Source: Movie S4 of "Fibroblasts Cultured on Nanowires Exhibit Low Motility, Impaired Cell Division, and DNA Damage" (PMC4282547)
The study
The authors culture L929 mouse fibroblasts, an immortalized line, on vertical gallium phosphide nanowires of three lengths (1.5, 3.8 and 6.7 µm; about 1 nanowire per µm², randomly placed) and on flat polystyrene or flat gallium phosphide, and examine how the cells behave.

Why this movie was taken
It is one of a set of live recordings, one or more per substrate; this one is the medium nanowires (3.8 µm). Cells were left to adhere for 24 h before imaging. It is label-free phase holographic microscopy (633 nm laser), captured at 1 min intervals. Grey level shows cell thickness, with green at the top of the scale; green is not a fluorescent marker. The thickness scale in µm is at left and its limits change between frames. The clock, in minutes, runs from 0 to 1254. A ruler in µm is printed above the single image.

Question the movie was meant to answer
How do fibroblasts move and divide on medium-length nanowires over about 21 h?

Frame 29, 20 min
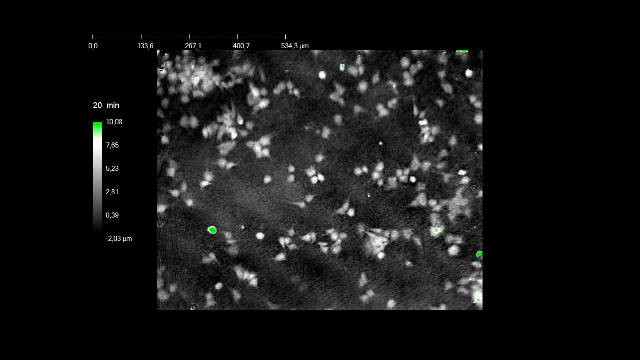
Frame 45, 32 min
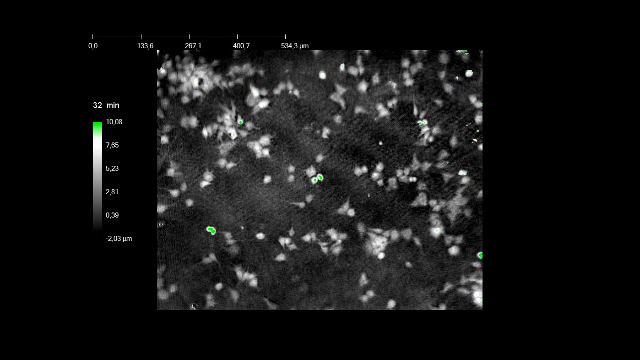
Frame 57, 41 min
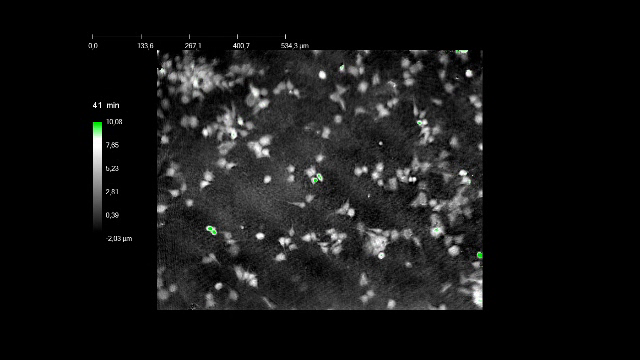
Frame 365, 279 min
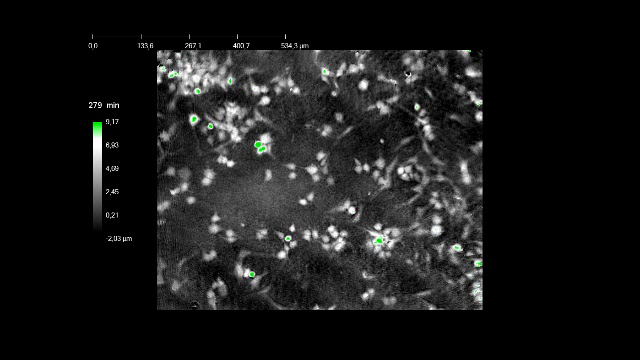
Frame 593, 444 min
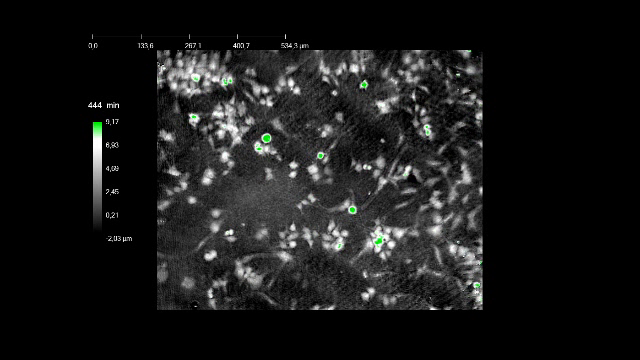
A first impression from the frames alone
Two touching fibroblasts seem to become one large round cell, which stays tall for hours and then breaks into lobes. Two similar bodies lie side by side from 0 to 65 min. By 101 min only one broad body is obvious there, and by 138 min it is one bright round cell. That cell is very tall and wide at 321-395 min and lobed by 429-444 min. The notes follow the tall cell but not the pair before it. Cell fusion, or sisters rejoining through an open midbody, would give a direct route to a binucleate cell with extra centrosomes and a delayed, faulty mitosis on wires. It is also possible that one cell rounded up over its neighbour or that the neighbour crept away, and the sampled frames do not show the merging step.

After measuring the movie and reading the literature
Two-humped cell rounds up, then splits in several
In one case on medium-length nanowires, two touching humps drew together into one giant round body of about the same total volume, which then split into at least three pieces; whether the humps were one abnormal cell or two cells was not testable without labels.

Said first: the tests that would decide between one cell and two, membrane and nuclear labels or a view before 0 min, cannot be run here. Everything below concerns one event.

The first reader was right about what happens. Two touching humps about 28 um apart draw together; the left edge moves in and the right edge stays. The groove is lost by about 85 min and there is one bright body by 138 min. Volume is about 5,200 um3 for the pair and 5,400-5,600 for the round body, with dips to 4,544 and 4,670 during the merge, so it is conserved only to about 13%. That is still enough to reject the stated refuter, because the humps were about 1,670 and 3,260 um3.

The body has the largest volume of 36 isolated rounding events in the movie. It takes about 300 min from one broad body to lobes, then gives at least three pieces. These later total only about 3,750 um3; a fourth piece may have joined a neighbour. Phase reconstruction fails at frames 475-523.

Whether cells fused cannot be told. One control cell in S6 starts to furrow, regresses, spreads and later shows two humps with a groove like this one. A cell that failed to divide can therefore resemble a touching pair, although that cell was sampled every 12 frames and true sisters overlap it in groove depth. My best guess, 55%, is that this was already such a cell. Oversized cells dividing into three or four after aborted division are what the paper shows on long wires.

Evidence against my reading: none of 7 other S4 giants clearly began with two humps, 3 being clearly single; 300 min is long even beside the paper's four-daughter cell; and the pieces at frame 637 (1,114 + 757 and 3,161 um3) nearly match the starting humps, as expected if two cells piled up and one divided. A normal mitotic cell on a flat one fits the wide, steep tall area poorly, but two cells rounding together is not excluded. Sisters re-merging through an open bridge also remains.

One possible repeat is in S5, unconfirmed; flat controls were not analysed.

The paper cites this movie for milder anomalies on medium wires, counts 3.7% multinuclear cells there, and prefers failed cytokinesis to fusion. Late furrow reversal and division of the resulting cells into several are known elsewhere. What is left as new is a single unlabelled example.

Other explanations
(1) Sisters from a division before filming re-merge through an open bridge during the movie: about 20%. For: groove lost gradually by about 85 min, deepest at frame 1; faint band across the gap. Against: no earlier division seen; a pre-existing binucleate cell looks the same. Needs midbody/membrane label: not available.
(2) Two complete cells piled up, one or both then dividing: about 20%. For: phase adds, so conserved volume cannot exclude it; at frame 637 the small pieces sum to 1,871 and the large one is 3,161 um3, close to the starting 1,666 and 3,262; four products, if real, also fit two ordinary divisions. Against the simple version, one flat cell under one normal mitotic cell: area above 8 um is 366-473 um2 (frames 457-475, just before unwrapping fails), while the right hump exceeds 5 um over only 160-252 um2 (frames 1-145) and isolated tall cells exceed 3 um over a median 359 um2 (quartiles 260-466); at frame 475 the outline is steep (above 2 um 542, above 8 um 420). Both cells rounding together is not excluded.
(3) Fusion of two unrelated fibroblasts: about 4%. No evidence for it beyond coalescence.
(4) Neighbour left, or artefact: about 1%. Against: volume not reduced by a whole hump, continuous edges.

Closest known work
Nearest: PMC4282547 (opened; source). Same: oversized L929 cells on wires, attributed to aborted division, later splitting into three or four, medium wires and this movie included. Left as new: only this one case in which two humps coalesce before the giant cell rounds.
PMC4686997 (opened, selected passages; same group, wire density): multinuclear cells counted, failed cytokinesis proposed; no merging in the passages read.
PMC2669054 (opened; myxofibrosarcoma): nearly all multinucleated cells came from furrow reversal, some at the end of constriction; only one cell seemed to fuse. No wires.
PMC11090133 (opened, selected passages; hepatocyte organoids): late furrow regression gives binucleate cells; polyploid M phases yield two, three or four daughter nuclei. Labelled; different cells.
PMC5355243, PMC6721694 (abstracts only): multipolar division of binucleate or polyploid cells. PMC4160194 (abstract only): L929 phase volume and cell cycle.

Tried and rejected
Neighbour leaving: rejected. One flat cell under one normal mitotic cell: disfavoured. Groove depth as proof of two cells: fails, since a failed-division cell and true sisters overlap. Product volumes: favour piling somewhat, not decisive. Two humps as a usual prelude to giant rounding: not supported, 0 clear of 7 other S4 giants. S4 (437,230) as a second merger: neighbour stays visible. S5 (362,70), a persistent two-humped body: did not become one round giant. Sphere geometry not used because displayed height saturates. First segmentation gave no output; replaced by a check.

